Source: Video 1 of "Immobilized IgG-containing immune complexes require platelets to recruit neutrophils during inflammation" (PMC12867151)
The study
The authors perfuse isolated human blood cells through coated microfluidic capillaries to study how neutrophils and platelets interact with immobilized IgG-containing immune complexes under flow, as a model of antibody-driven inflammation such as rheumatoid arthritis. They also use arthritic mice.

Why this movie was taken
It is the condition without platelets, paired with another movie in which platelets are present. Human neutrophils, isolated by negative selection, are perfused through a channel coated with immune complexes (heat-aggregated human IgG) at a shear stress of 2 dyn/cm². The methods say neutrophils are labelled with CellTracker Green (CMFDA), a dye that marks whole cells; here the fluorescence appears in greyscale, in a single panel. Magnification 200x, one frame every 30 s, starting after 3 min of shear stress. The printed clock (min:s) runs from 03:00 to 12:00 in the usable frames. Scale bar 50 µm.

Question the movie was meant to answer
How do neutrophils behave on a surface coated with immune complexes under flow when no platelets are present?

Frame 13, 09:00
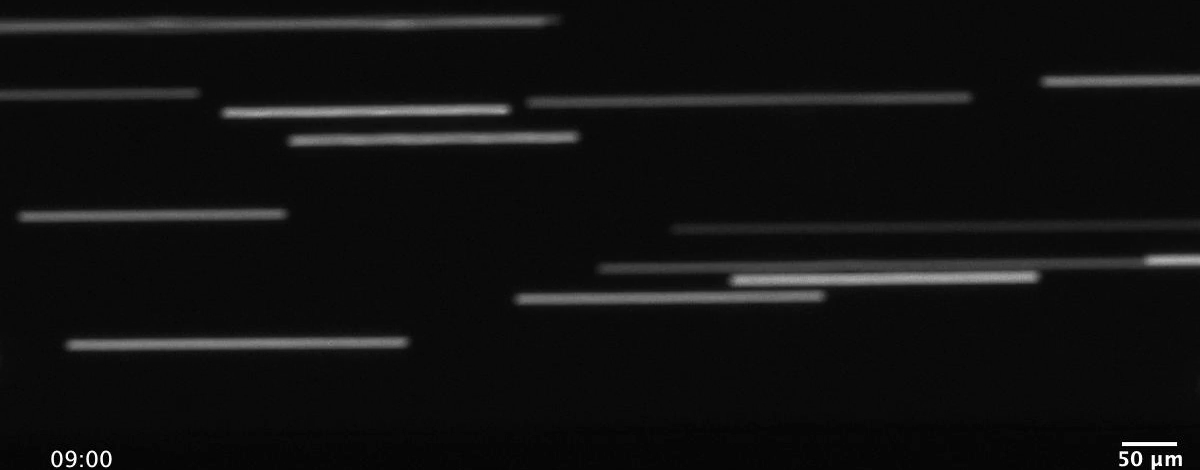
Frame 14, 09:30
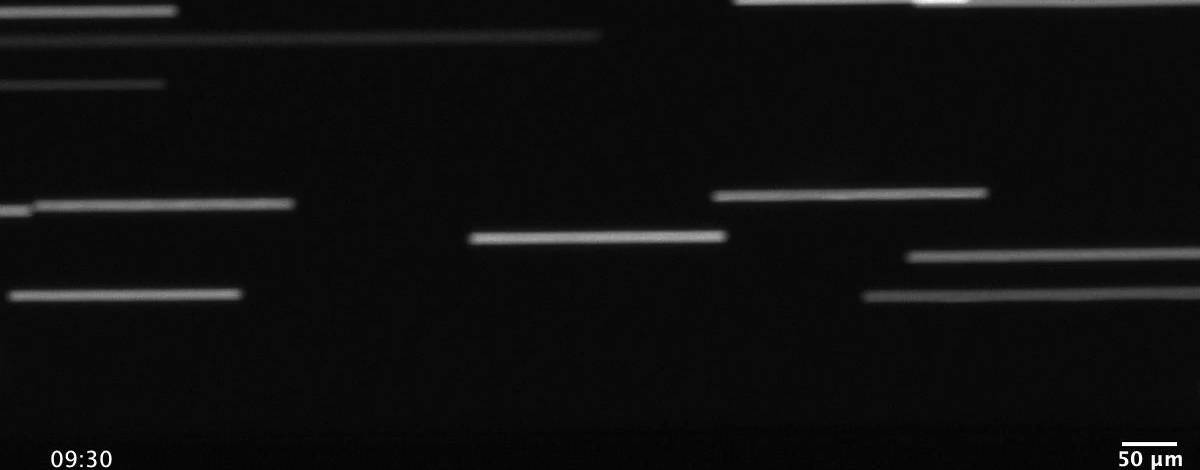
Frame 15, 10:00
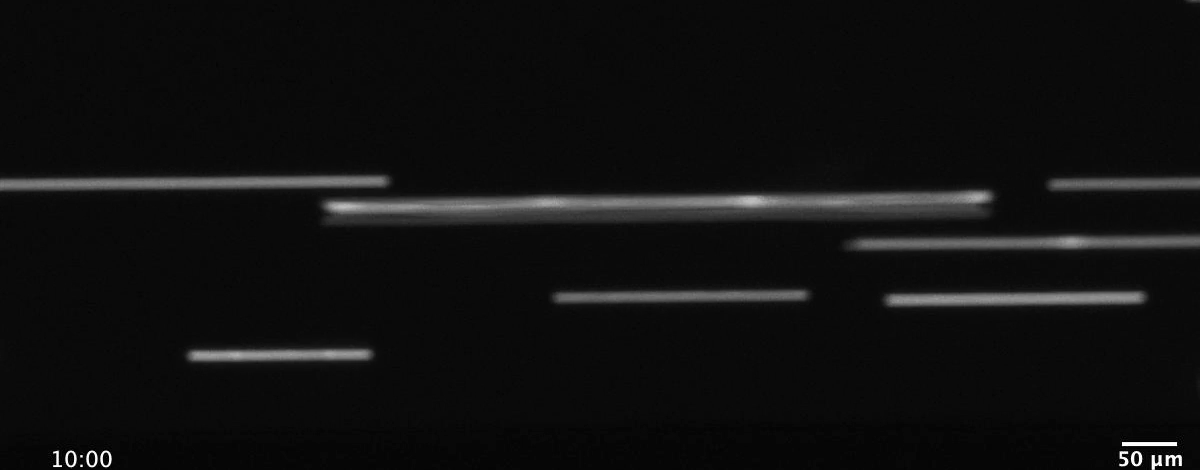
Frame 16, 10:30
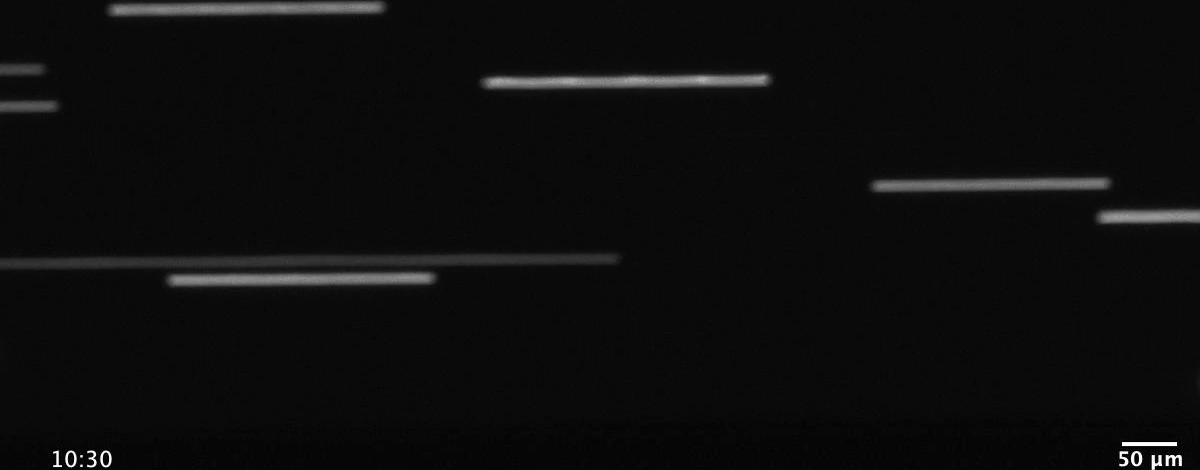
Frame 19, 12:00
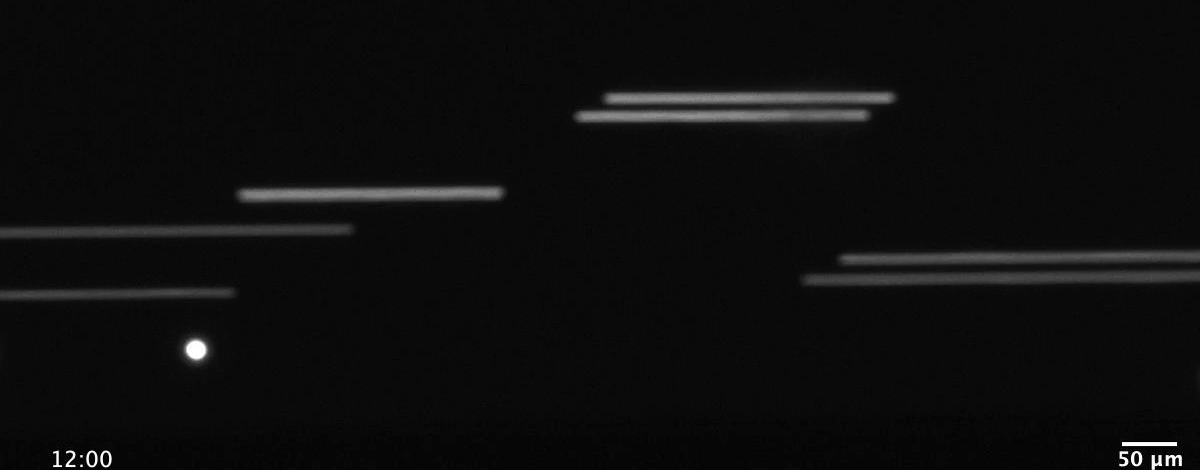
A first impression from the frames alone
The three slowest events in full view fall on the same small patch of coating, and only from 10:00 onward. Frames: the 165 µm cell at 10:00, the 145 µm cell at 11:30 and the neutrophil held at 12:00 lie on almost the same line, within about 5 µm laterally. The held cell sits inside both slow tracks, near one end. The notes linked only the last two. Cells crossing or passing close to this stretch earlier kept ordinary speed (about 220 µm at 06:30, about 310 µm at 09:00), so a permanently slow streamline is not enough. Inference: a local patch of denser immune complex, or something deposited there after about 09:00 (cell remnant, shed membrane, a few contaminating platelets), may give a brief grip. Alternatively, cells in this lane may simply ride lower later on. If it is the patch, capture without platelets would depend on rare hot spots rather than rare cells. With only three events, coincidence remains possible.

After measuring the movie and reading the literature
Late slow neutrophils share no proven sticky patch
Two unusually slow neutrophils and one held neutrophil line up on one small stretch of the antibody-coated channel, but two even slower cells and what looks like an earlier held cell lie elsewhere, and neither slow cell brakes at the held cell's spot, so a special sticky patch is not supported.

The tests that would settle the cause, namely uncoated or bead controls, Fc-receptor block, labelled IgG and platelets, continuous imaging and replicates, are absent. This is one movie, and the cause of slowing is untested.

Neutrophils appear here as streaks whose length reports speed. The first reader's measurements hold up to 12:00. Cells at 10:00 and 11:30 moved 165 and 148 µm per exposure, against a minimum of 206 µm among 89 earlier complete tracks. Their lanes pass about 5 and 1 µm from the cell held from 12:00, and their width and brightness look ordinary.

The claim fails over the whole file. Of 110 complete tracks, 4 are below 200 µm; 2 cross the spot and 2 do not. Those 2 are the slowest: 117 µm at 12:30, clipped at the top of the frame, and 137 µm at 14:00 near the side margin. What is best read as a second held cell, only half in view, appears at 08:30 about 910 µm away, before the supposed onset. The cell at the spot stays to 15:00, so it is firmly held.

A patch should also brake cells. Brightness rises where a cell lingers, and at the spot it is 1.035 and 1.018 of each track's median, within the ordinary range of 0.944-1.062. A simulated pause of 2% of the exposure would give 1.17. No fluorescent remnant lay there beforehand.

Some results go against this reading. The 11:30 track is uneven, peaking at 1.21 about 100 µm from the held cell. Co-location has p = 0.003-0.006 by two post hoc tests, though 0.06-0.14 for any same-lane pair. Slow tracks are 4 of 4 late (p = 0.001), but this weakens to 0.035 with the two lane tracks alone. Near the margin, 0 of 11 early and 3 of 3 late tracks are slow, which fits a wider late change as well as a patch. Side-wall shear explains only 4-8% of the slowing in this lane, so a real 20-30% remains. Low riding or weak receptor drag could produce it; neither is shown.

The paper reports wash-out without platelets while plotting small non-zero adhesion on complexes alone in Figures 1D and S1B, and near zero in 3E and S12B. It maps no positions. Direct Fc-receptor capture in Jurkat cells is known at 1 dyn/cm² (PMC6265255). What remains new is a single coincidence, not an established hot spot.

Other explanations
1. Weak Fc-receptor drag, not tied to one spot (about 0.20). For: a firm hold to 15:00; FcγRIIIB tethering and slow rolling are described in the paper's introduction; the 11:30 track is somewhat uneven. Against: the cells still moved at about 70-80% of floor speed, much faster than rolling; no blocking or uncoated control. Not separable from the leading reading here.
2. A sticky patch or later deposit, including remnants or stray platelets (about 0.10). For: 2 slow tracks and 1 held cell within about 5 µm laterally; p = 0.003-0.006 post hoc. Against: no braking at the spot, no visible remnant, slow along the whole 148-165 µm so it would need to be at least about 180 µm long, 2 of 4 slow tracks and 1 of 2 held objects elsewhere. Unlabelled IgG or platelets would be invisible; the paper gives fewer than 1 platelet per 1,000 neutrophils.
3. Falling flow or emptying reservoir (about 0.07). For: frames 21, 24 and 25 have no streaks and two of the slow tracks are at 12:30 and 14:00. Against: ordinary speeds elsewhere up to 12:00.
4. Exposure, scale or display artefact (about 0.03). Against: ordinary streaks of normal width in the same frames.

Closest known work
Nearest: PMC12867151 (source, opened): same assay, rare platelet-free adhesion already plotted as area; no positions or speeds. What is left as new is only one unreplicated coincidence in one movie. PMC6265255 (opened): Jurkat cells with FcγRIIA or FcγRIIIB adhere to plate-immobilised immune complexes at 1 dyn/cm² without platelets; differs in cell and shear, no mapping in the passages read. PMC10407253 (opened): primary adhered neutrophils promote secondary adhesion at hot spots, but through living endothelium, absent here. PMC2740820 (opened): white cells marginate to side walls in shallow rectangular channels, in blood with red cells; analogy only. PMC4968475 (opened): models of sphere velocity near a channel wall; general support for dependence on shear and gap. Searches for patch-driven clustering gave no match, within openly licensed papers.

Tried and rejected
Fluorescent remnant at the spot before arrival: none. Pause at the spot: none; simulated pauses of 2, 5 and 10% of the exposure give 1.17, 1.41 and 1.85. Hidden slow cell at 05:30: two overlapping ordinary tracks. Side-wall shear as sole cause at y 350: insufficient. Whole-flow slowing before 12:00: rejected. Streak lengths in Video 2: contaminated by adherent cells and the scale bar, not used. Flow direction: not established; small, mixed creep only. My earlier wording that both cells moved evenly was too strong: the 11:30 track peaks at 1.21.

